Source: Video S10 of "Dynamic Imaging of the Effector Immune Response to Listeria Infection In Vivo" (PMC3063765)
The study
The authors use intravital confocal microscopy of the intact, blood-perfused spleen of anaesthetised mice to film immune cells in the subcapsular red pulp during infection with the intracellular bacterium Listeria monocytogenes (Lm).

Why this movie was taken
It belongs to the part on effector CD8+ T cells at foci of Lm growth. A CD11c-EYFP CB6/F1 mouse was infected with 2.5×10^4 Lm-RFP; 48 hours later it received L9.6 CD8+ T cells, whose receptor recognises a peptide of the Lm protein p60, activated in vitro and labelled with Bodipy-630. Single panel, labelled 72 hours post infection. Green: CD11c-EYFP dendritic cells (DC). Blue: L9.6 T cells. Red: Lm-RFP, bacteria expressing TagRFP from the actA promoter, active only once they enter the cytosol. The white arrow marks a DC the authors call infected. The printed clock runs from about 11.0 to 35.5 min, about 30 s per frame. Scale bar 45 µm. Whether each frame is one plane or a projection is not stated.

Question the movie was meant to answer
How do Lm-specific CD8+ T cells behave relative to DC, with or without visible bacteria, at a focus of infection?

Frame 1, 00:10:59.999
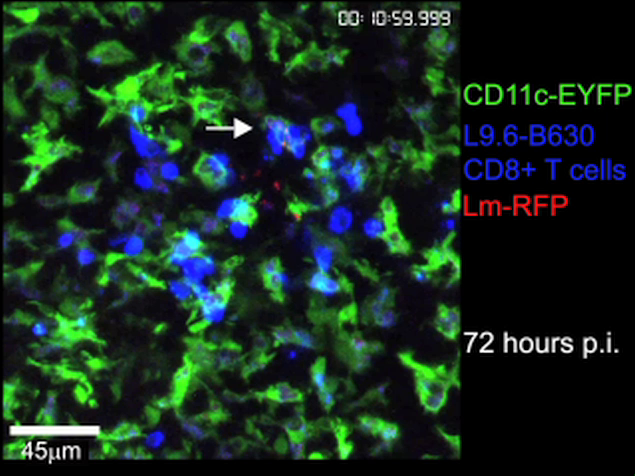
In the splenic red pulp, dendritic cells (DC) sample material carried in the blood, and Listeria exploits this by entering phagocytes and escaping into their cytosol. There it secretes p60; from other work, the host proteasome cuts this protein and MHC class I displays its peptides. Effector L9.6 cells that recognise this complex would be expected to slow, hold contact, release cytokines such as IFN-γ and kill with perforin and granzymes. The movie asks which DC hold these T cells, and whether visible bacteria are required.

At 72 hours the focus is already occupied. L9.6 cells are concentrated around a small group of Lm-RFP specks, while the surrounding DC network holds few. The arrowed DC contains red specks and has several T cells pressed against it. Other DC nearby, with no visible bacteria, also carry one or more T cells, perhaps because they present acquired antigen, or hold bacteria that are out of view or not expressing TagRFP. Conversely, an EYFP-bright body beside bacteria has no obvious T cell attached. Several specks lie in an EYFP-poor gap, so they may sit in CD11c-negative cells or in remains of dead ones. One frame shows apposition only; duration, signalling and killing remain unknown.

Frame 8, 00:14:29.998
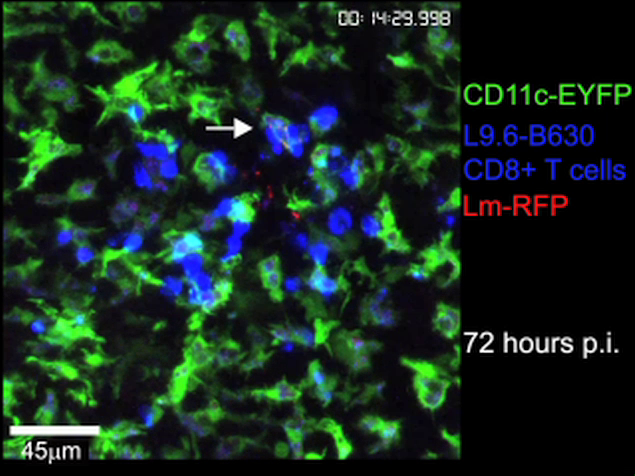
The effector T cells are sorting into two behaviours, arrested and migrating, as expected if antigen on some cells delivers a stop signal. The L9.6 cells on the arrowed DC hold their places for the full 3.5 minutes while its red bacterial signal persists, so that apposition is now a sustained contact. T cells on several DC without visible bacteria also stay, so visible Lm-RFP is not required for retention over this time.

Others are moving. One L9.6 cell elongates out of the DC–T cell cluster below the focus, crosses to a T cell beneath a neighbouring DC, then loses contact with the cluster it left. Another shortens and shifts about 12 µm toward the arrowed DC. Chemokines or random search could bring them there; the frames cannot separate these.

Bacterial specks in the EYFP-poor gap shift by a few micrometres, through bacterial motility, host-cell movement or focus change. The arrowed DC remains intact, with no visible sign of killing.

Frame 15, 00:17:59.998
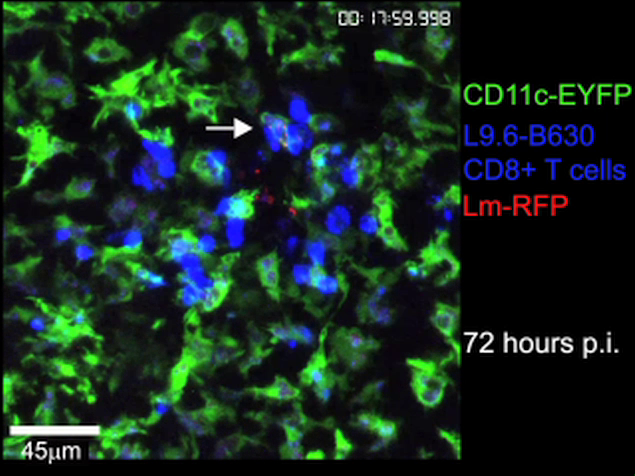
The effector T cells are exchanging DC partners while a core of arrested cells stays put. The L9.6 cell that had been approaching leaves a dim EYFP-positive cell, stretches a leading edge onto the arrowed DC–T cell cluster within about a minute, then draws its body in and remains there. Earlier T cells and bacterial signal persist on that DC, extending contact to seven minutes.

Recruitment is not confined to visibly infected DC. A lone T cell below the focus joins two others at a DC without visible Lm-RFP, and a cell beside a neighbouring cluster elongates and slides about 8 µm onto the process of the next DC. The cell that crossed to the EYFP-bright DC pulls in its trailing end and packs beneath the T cell already there, so the two look like one column. Arrest and migration therefore look like states that individual cells can switch between, probably as antigen-receptor signals compete with motility cues.

One large round L9.6 cell, about 14 µm wide with a dark nuclear centre, stays put without an evident EYFP-positive partner; a CD11c-negative cell may hold it, or it may have rounded for another reason, such as division.

The arrowed DC shows no visible breakdown; sublethal signalling remains untested.

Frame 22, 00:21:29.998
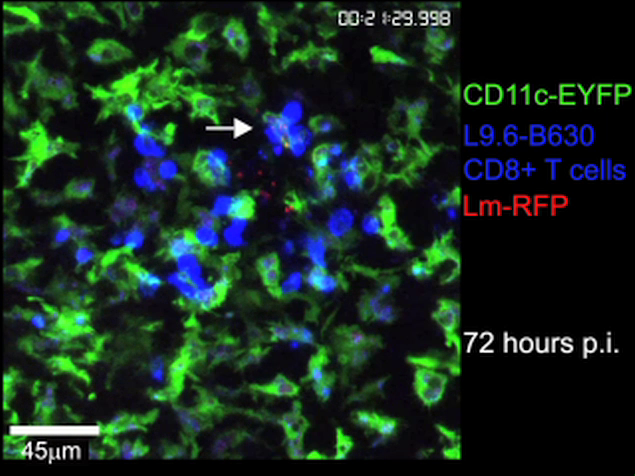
The T cells use one another as well as DC as footholds, and holding position does not mean being still. Beneath the EYFP-bright DC beside the bacterial gap, the T-cell column is two cells: the resident, and the one that crossed over from the cluster below. The newcomer's free end broadens, stretches toward a round neighbour, then swings a narrow process the other way, while the column stays at the DC. It may be scanning for peptide–MHC or a path onward; integrin adhesion or antigen signals could hold it.

Other T cells travel. Below the focus, one climbs about 18 µm alongside an elongated DC toward the infected area, roughly 5 µm/min. Another elongates away from a three-cell group and settles between that group and a neighbouring DC, so contacts at DC without visible Lm-RFP can be brief. In the cluster to the left of the focus, an elongated T-cell mass resolves into two bodies in the last 30 seconds. They were already separate at 11:00 and slid together by about 14:30, so this is overlapping cells parting, not division.

The arrowed DC retains T cells and Lm-RFP for 10.5 minutes, still without visible collapse.

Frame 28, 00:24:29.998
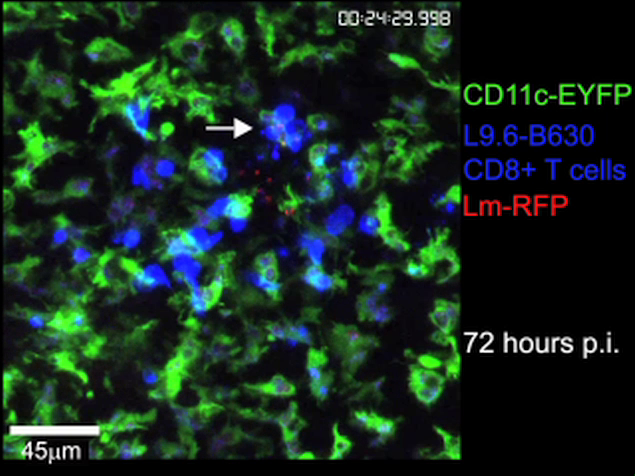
The L9.6 cells are serially sampling DC around a stable infected core, taking new partners within minutes. Beneath the EYFP-bright DC, the T cell that had arrived from the cluster below moves on: it bridges to the round neighbour for about a minute, then its bulk joins that neighbour on the next DC, leaving one small round resident T cell behind. In that lower cluster another T cell peels off, crosses about 12 µm to the DC on its left in roughly a minute, and stays. A third slides beneath an elongated DC and spreads along its base. None of these partners shows Lm-RFP, so they may present acquired p60 peptide, or adhesion and chemokines may suffice.

The large round L9.6 cell on the right loses its dark nuclear centre and lengthens from about 16 to 19 µm. Nuclear envelope breakdown would let dye fill the centre like this, so it may be entering mitosis.

In the upper-left cluster, a T cell climbs about 12 µm onto the DC network as the small irregular EYFP-positive body it leaves rounds into a smooth sphere, perhaps a dying fragment or a retracting process; no lethal hit is shown.

The arrowed DC retains its T cells and bacteria for 13.5 minutes, without visible collapse.

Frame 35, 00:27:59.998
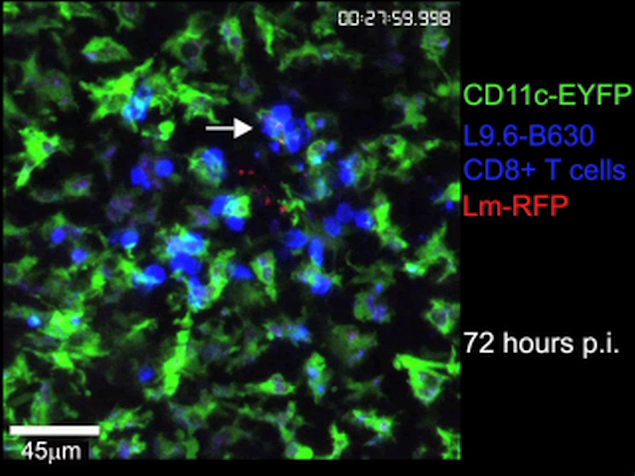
An L9.6 T cell appears to divide at the edge of the focus. The large round cell that had lost its dark nuclear centre pinches in the middle from about 25:00 and resolves by 27:30 into two rounded bodies, each about 10 µm wide against 14 µm for the parent. Total dye changes little and each body holds about half, with no second cell seen arriving, which fits cytokinesis much better than overlapping cells parting; without a chromosome marker this remains an inference. So effector cells probably still expand where bacteria persist, here without an evident EYFP-positive partner.

Elsewhere contacts are renewed. Below the bacterial gap, the T cell that had spread along an elongated DC gathers on its flank, stretches and comes off within the last minute, having crossed about 13 µm, its leading tip already near the next DC. The DC it left shows no Lm-RFP and stays intact, so any stop signal was short-lived and contact did not visibly destroy it. Another T cell emerges beside a T-cell pair and moves several micrometres into the EYFP-poor area under the bacteria.

The smooth EYFP-positive sphere at the upper-left cluster is irregular again, which favours a mobile cell or process over a dying one. The arrowed DC keeps its T cells and faint bacterial signal at 17 minutes.

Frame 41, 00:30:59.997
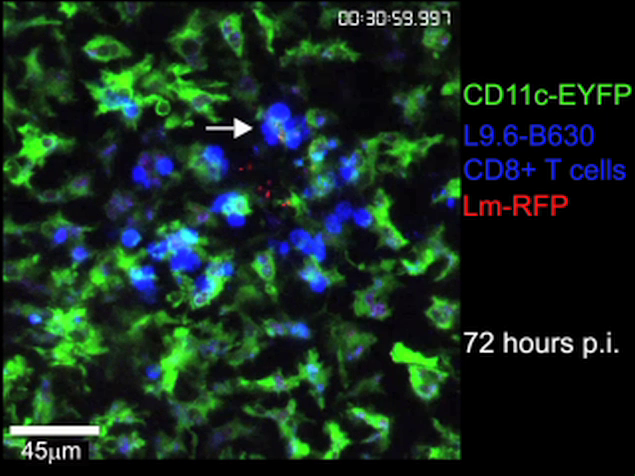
The effector T cells hand themselves from one DC to the next. The L9.6 cell that came off the elongated DC below the bacterial gap keeps going: it crosses a further 9–10 µm and settles by about 30:00 on the flank of the neighbouring DC, leaving the first without an attached T cell. A second T cell at the new DC's base moves up along its body, so this DC, with no visible Lm-RFP, now holds two. Chemokines, adhesion or peptide–MHC on the new partner could each account for the choice.

To the right of the gap, a bacterial speck that had lain beside a group of EYFP-positive DC shifts about 4 µm at 30:30 and now overlaps one of them, beside T cells already there. Uptake, motility or a bacterium passing in front would look alike.

In the upper-left cluster, T cells shift several micrometres deeper into the DC network. Beside them a thin EYFP-positive fold curls and closes by 29:30 into a hollow ring about 9 µm wide, then tightens. It could be a ruffle closing on fluid or on an unlabelled cell; death is not shown.

The arrowed DC keeps its T cells and Lm-RFP at 20 minutes, and the gap bacteria show no evident clearance.

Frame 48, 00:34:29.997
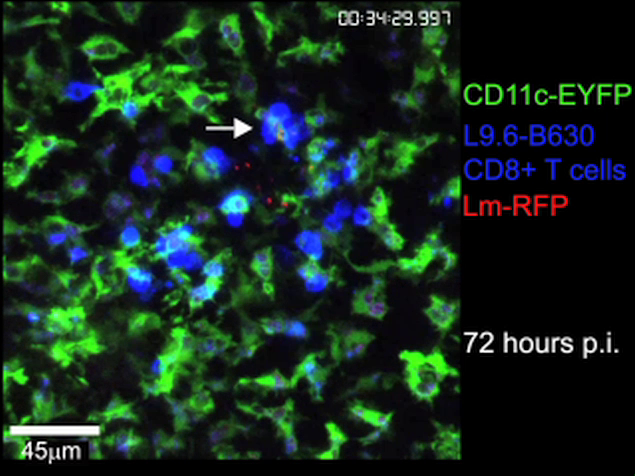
The L9.6 cells still divide into a stable infected core and a mobile fringe. In the upper-left cluster, one T cell pulls away from another lodged in the DC network and squeezes out the far side, away from the focus, covering roughly 17 µm mostly within two minutes. It then slows as a teardrop whose narrow end still touches the DC. It has probably regained motility as antigen signalling fell below the stop threshold, with integrins or a membrane tether holding its tail. The T cell that had moved into the EYFP-poor area below the bacteria goes the other way, closing up against the T-cell pair it emerged from by about 32:00.

The EYFP-rimmed hollow ring opens into a hook and is gone by 32:30. A second, smaller ring appears beside the arrowed DC at 32:00, shrinks and vanishes within two minutes, so these look like transient membrane folds or ruffles of active DC rather than dying cells.

To the right, a DC's thin process, already reaching about 30 µm toward the T cells below the gap, thickens, by filling or entering the plane.

The arrowed DC keeps its T cells at 23.5 minutes and its Lm-RFP signal enlarges somewhat; multiplication, clustering and focus cannot be separated. Specks in the gap persist.

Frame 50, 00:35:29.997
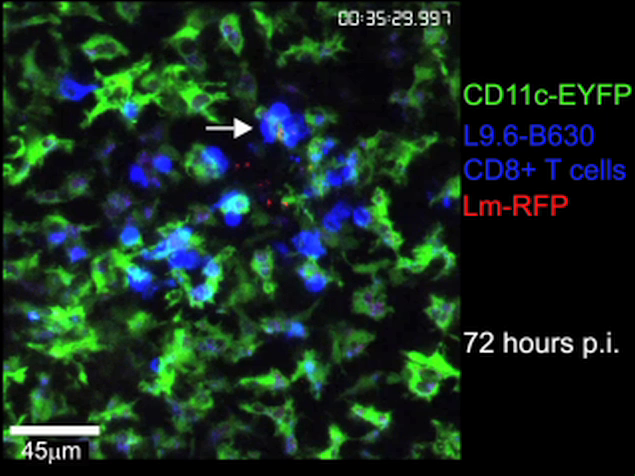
The L9.6 cells end the movie with an arrested core on the infected DC and neighbours still probing. In the cluster below and left of the focus, a T cell pushes a tapering projection toward the adjacent DC–T cell group, its tip advancing about 8 µm in a minute while its body stays put. EYFP overlaps the projection, so it may be crawling along a DC process, still held by adhesion or antigen signals. The teardrop T cell leaving the upper-left DC advances only 2–3 µm and its tail does not release, which supports tethering.

The two bodies from the apparent division remain side by side without leaving the focus, so the probable daughters have not yet dispersed. The long DC process on the right keeps its thin end, only dimmer.

About five bacterial specks remain in the EYFP-poor gap, as many as at 11:00, and another still overlaps the EYFP-positive DC to its right, so no clearance is evident.

The arrowed DC, now largely covered by T cells, keeps some EYFP and its Lm-RFP at 24.5 minutes. Prolonged contact thus occurs without visible lysis, but neither antigen recognition nor sublethal signalling is shown directly.

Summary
Listeria in the cytosol secretes p60, and from other work, infected cells display its peptides on MHC class I [PMC3299774]. L9.6 effector T cells recognising them should stop and attack. At 11:00, T cells already crowd a small bacterial focus in the red pulp, several of them on the arrowed infected DC. That DC keeps T cells and bacterial signal until 35:30, and gains another T cell by 18:00. Around this core, T cells pass between DC without visible Lm-RFP: one crosses to the EYFP-bright DC by 14:30, shares it with a resident T cell, and moves back to the lower cluster by 24:30; another leaves one DC by 28:00 and is on the next by 31:00. One T cell that strays into the EYFP-poor area by 28:00 is back against its neighbours soon after 31:00, and another pushes out of the upper-left DC but is still attached by its tail at 35:30. One T cell appears to divide at the edge of the focus between about 22:00 and 27:30. Arrest and motility probably reflect a changing balance between antigen signals, adhesion and chemokines. No DC visibly lyses under attack, and bacterial specks persist.

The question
Partly answered. L9.6 cells cluster at the focus and stay on the arrowed DC throughout (11:00, 18:00, 24:30, 31:00, 35:30). Visible bacteria are not required: T cells also remain on several DC near the focus without lasting Lm-RFP, including one just below and left of the arrowed DC in all five frames. Other contacts on bacteria-free DC are brief or exchanged (21:30 to 31:00). A difference in contact duration is only suggested, because one infected DC is marked and nothing was quantified. T cells of another specificity are absent here, so antigen dependence is not shown. The study's companion Video S9 has polyclonal CD8+ T cells at a focus too, and its title calls the slowing both antigen dependent and independent; in infected liver, receptor specificity made no difference to T cell patrolling close to foci [PMC5958313]. Hidden or non-expressing bacteria remain possible: one speck comes to overlap another DC carrying T cells from 30:30. Killing is neither seen nor excluded.

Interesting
1. Two rounded L9.6 cells on the left hold their places from 11:00 to 35:30 with little EYFP beside them. CD11c-low macrophages or monocytes may present p60 to them. The arrest is fairly certain, the partner unknown. Label these cells and compare L9.6 with T cells of irrelevant specificity.

2. Bacterial specks persist in the EYFP-poor gap, four to seven being resolvable throughout and shifting only micrometres, while T cells mostly surround it. The bacteria may occupy CD11c-negative cells or cell remains that attract few T cells. Confidence is moderate, since contacts could lie out of plane. Test with thicker z-stacks, myeloid markers and a bacterial viability reporter.

3. A large round T cell on the right, single since 11:00, loses its dark nuclear centre near 22:00, elongates, pinches from about 25:00 and by 28:00 is two 10 µm bodies that each hold about half the dye. Effector T cells therefore probably still divide inside the focus, here without a visible DC partner. Confidence is fairly high, since no second cell is seen arriving. Test with T cells carrying a nuclear histone or FUCCI reporter, and compare division rates inside and outside foci.

